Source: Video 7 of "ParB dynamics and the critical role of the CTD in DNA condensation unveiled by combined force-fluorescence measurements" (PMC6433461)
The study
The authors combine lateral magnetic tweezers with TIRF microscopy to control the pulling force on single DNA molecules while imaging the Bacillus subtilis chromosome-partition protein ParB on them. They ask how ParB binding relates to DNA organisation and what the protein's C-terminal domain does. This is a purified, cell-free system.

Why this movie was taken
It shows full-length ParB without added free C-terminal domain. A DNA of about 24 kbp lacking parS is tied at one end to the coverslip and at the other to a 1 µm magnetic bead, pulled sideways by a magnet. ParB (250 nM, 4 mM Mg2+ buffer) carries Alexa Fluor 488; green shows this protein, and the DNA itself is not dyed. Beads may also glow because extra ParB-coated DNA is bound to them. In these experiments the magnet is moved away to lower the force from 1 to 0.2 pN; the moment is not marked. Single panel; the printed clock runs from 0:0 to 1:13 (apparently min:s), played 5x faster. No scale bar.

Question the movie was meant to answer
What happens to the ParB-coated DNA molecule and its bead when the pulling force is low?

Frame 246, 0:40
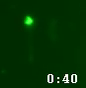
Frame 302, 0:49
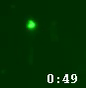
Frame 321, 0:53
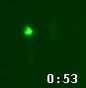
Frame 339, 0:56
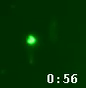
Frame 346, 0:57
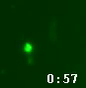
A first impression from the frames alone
After a long hold, the tether shortens to little over a quarter of its length, and the rate increases late. Seen: the bead keeps its distance from the anchor until about 0:46. It loses roughly a quarter of that distance by 0:53, nearly half by 0:56 and almost three quarters by 0:58. On the contact sheets the inward speed is about three times higher after 0:54 than before. Established: bare DNA taken from 1 to 0.2 pN should lose only about a fifth of its length. Inference: bridging between ParB dimers explains the excess. The speeding up would fit self-reinforcing bridging, in which slack DNA brings more ParB-bound segments within reach. An alternative is that the magnet was still being withdrawn, so falling force set the rate, possibly to well below 0.2 pN.

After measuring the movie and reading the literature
Slackening protein-coated DNA pulls its bead in faster
When the magnet is withdrawn, one ParB-coated DNA shortens at an increasing rate until its bead sticks to the glass at about 30% of the starting length; the shortening is the paper's own result, and the speed-up cannot be separated from a force that may still have been falling.

What cannot be tested comes first. There is no force or magnet log and no protein-free control, so the cause of the speed-up stays inferred.

What is seen is firm, in one molecule. The bead holds 42 px from its anchor to about frame 285, then moves in ever faster: 95% of length at frame 298, 75% at 325, 50% at 342, 32% at 354. Speed rises from about 1 to 5.3 px/s. The result survives shifting the anchor by 2 px, with an end length of 0.20-0.33.

The best control, Video 9, has excess CTD to block bridging. It too accelerates, from 0.004 to 0.043 of length per second, before levelling near 0.82. Video 7 has similar rates down to about 0.85, then runs on to 0.125 per second. Bare DNA at 0.2 pN should rest at 0.74. The first quarter of the shortening, and its acceleration, therefore need no ParB bridging.

The rest is probably partly bridging, but this movie alone does not show it. Bare DNA under a near-exponentially falling force, ending at about 0.05 pN, would trace the whole curve (R2 0.983). Sideways jitter speaks mildly against that (P 0.02-0.16, against 0.24-0.35 for a 0.2 pN floor), and a coarser test did not exclude it.

Video 8, the only other full-length ParB force drop, gives mixed evidence. Its shortening to 0.63 is about what bare DNA would do at its jitter-implied force of 0.15 of the hold. After pulling resumes to about 0.85 of the hold force, however, the still-free bead stays at 0.80, where bare DNA should exceed 0.92. That lasting shortening supports bridging, or tether stuck to the glass. Its rate rises about fivefold, ten times slower than Video 7, then falls. So strong late acceleration appears in 1 of 2 ParB movies, and self-reinforcing bridging is not established.

The end needs a caution. From about frame 352 the jitter collapses to 0.05 px: the bead has stuck. Beads freeze in all three tracked movies. In the CTD control about 20 frames of the plateau precede the freeze; the rest is uninformative.

The paper reports the shortening (Figure 5A, Video 7) and suspects surface interaction for irreversibility. Figures 1, 2 and 5 and response images 4-7 show no time course. The nearest paper opened, PMC5831119, records extension in a near-identical event; PMC4333373 plots mean condensation curves. What remains is a measured detail of a known result.

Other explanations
1. All elastic: force kept falling to about 0.05 pN. About 30%. For: the force a worm-like chain would need falls 0.89, 0.53, 0.24, 0.10, 0.047 pN, near one exponential (tau 3.6 s, R2 0.983); force in lateral tweezers depends exponentially on magnet distance (PMC5831119); Figure 5C shows 0.03 pN reached. Against: paper states 0.2 pN; late jitter 1.08 px against 1.46-1.72 expected (P 0.02-0.16 by assumed drag; lag-difference P 0.007-0.17). Cautions: the 0.2 pN floor also predicts slightly more jitter than seen (P 0.24-0.35; lag-difference 0.06-0.28), and a coarser test left 0.05 pN open. The implied exponent steepens 1.7-fold midway.
2. Self-reinforcing bridging at constant force. About 12%. For: rate rises below 0.73. Against: Video 8 rises only from 0.003 to 0.0135/s (also about fivefold, but ten times slower), then falls to 0.005-0.006/s with further shortening; finer windows are noisy. Force unlogged.
3. Bead rolling or sticking sets the rate. About 2%. Jitter is free until about frame 350; explains only the end.
4. Tracking, saturation or splice artefact. Under 1%: 30 px displacement against about 0.2 px noise.

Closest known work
Nearest: PMC5831119 (same lab, 2018; opened): lateral tweezers with TIRF, 500 nM ParB-AF, 0.9 to 0.3 pN, simultaneous extension trace and kymograph; the bead is dragged to the anchor and condensation is called uniform. Differs in concentration and force; its plotted curve was not available to me.
PMC4333373 (Taylor 2015; opened in passages): unlabelled ParB, 4 to 0.34 pN, ~6 kb; shortening far beyond bare DNA, 3±2 s without parS, mean condensation curves plotted. Curve shape not seen by me.
PMC5731820 (opened in passages): wild type progressive; a KK mutant condenses suddenly, only at 0.09 pN.
PMC10681803 (opened in passages): abrupt cooperative drop below about 0.3 pN, but needs CTP and parS.
PMC8299390 (opened in passages): CTP- and parS-driven condensation at 0.3 pN.
Left as new: only the rate profile of this one tether and the timing of bead arrest.

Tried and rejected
Video 9 threshold tracking was noisy for the first 30 frames and was redone with a smoothed centroid. Video 10 tracking caught the clock digits and is discarded. Video 8 tracking jumps in 5 of the kept frames at about 541-580, so those rates are not used. Jitter-based force: coarse windows could not separate 0.05 from 0.2 pN, a trajectory-following test favours 0.2 pN only weakly. Video 8's tether spot stays at 0.50-0.55 of length, then 0.46-0.47 at frames 471-501, so shortening is near uniform but not exactly. Searches of titles and abstracts found no length-dependent acceleration.

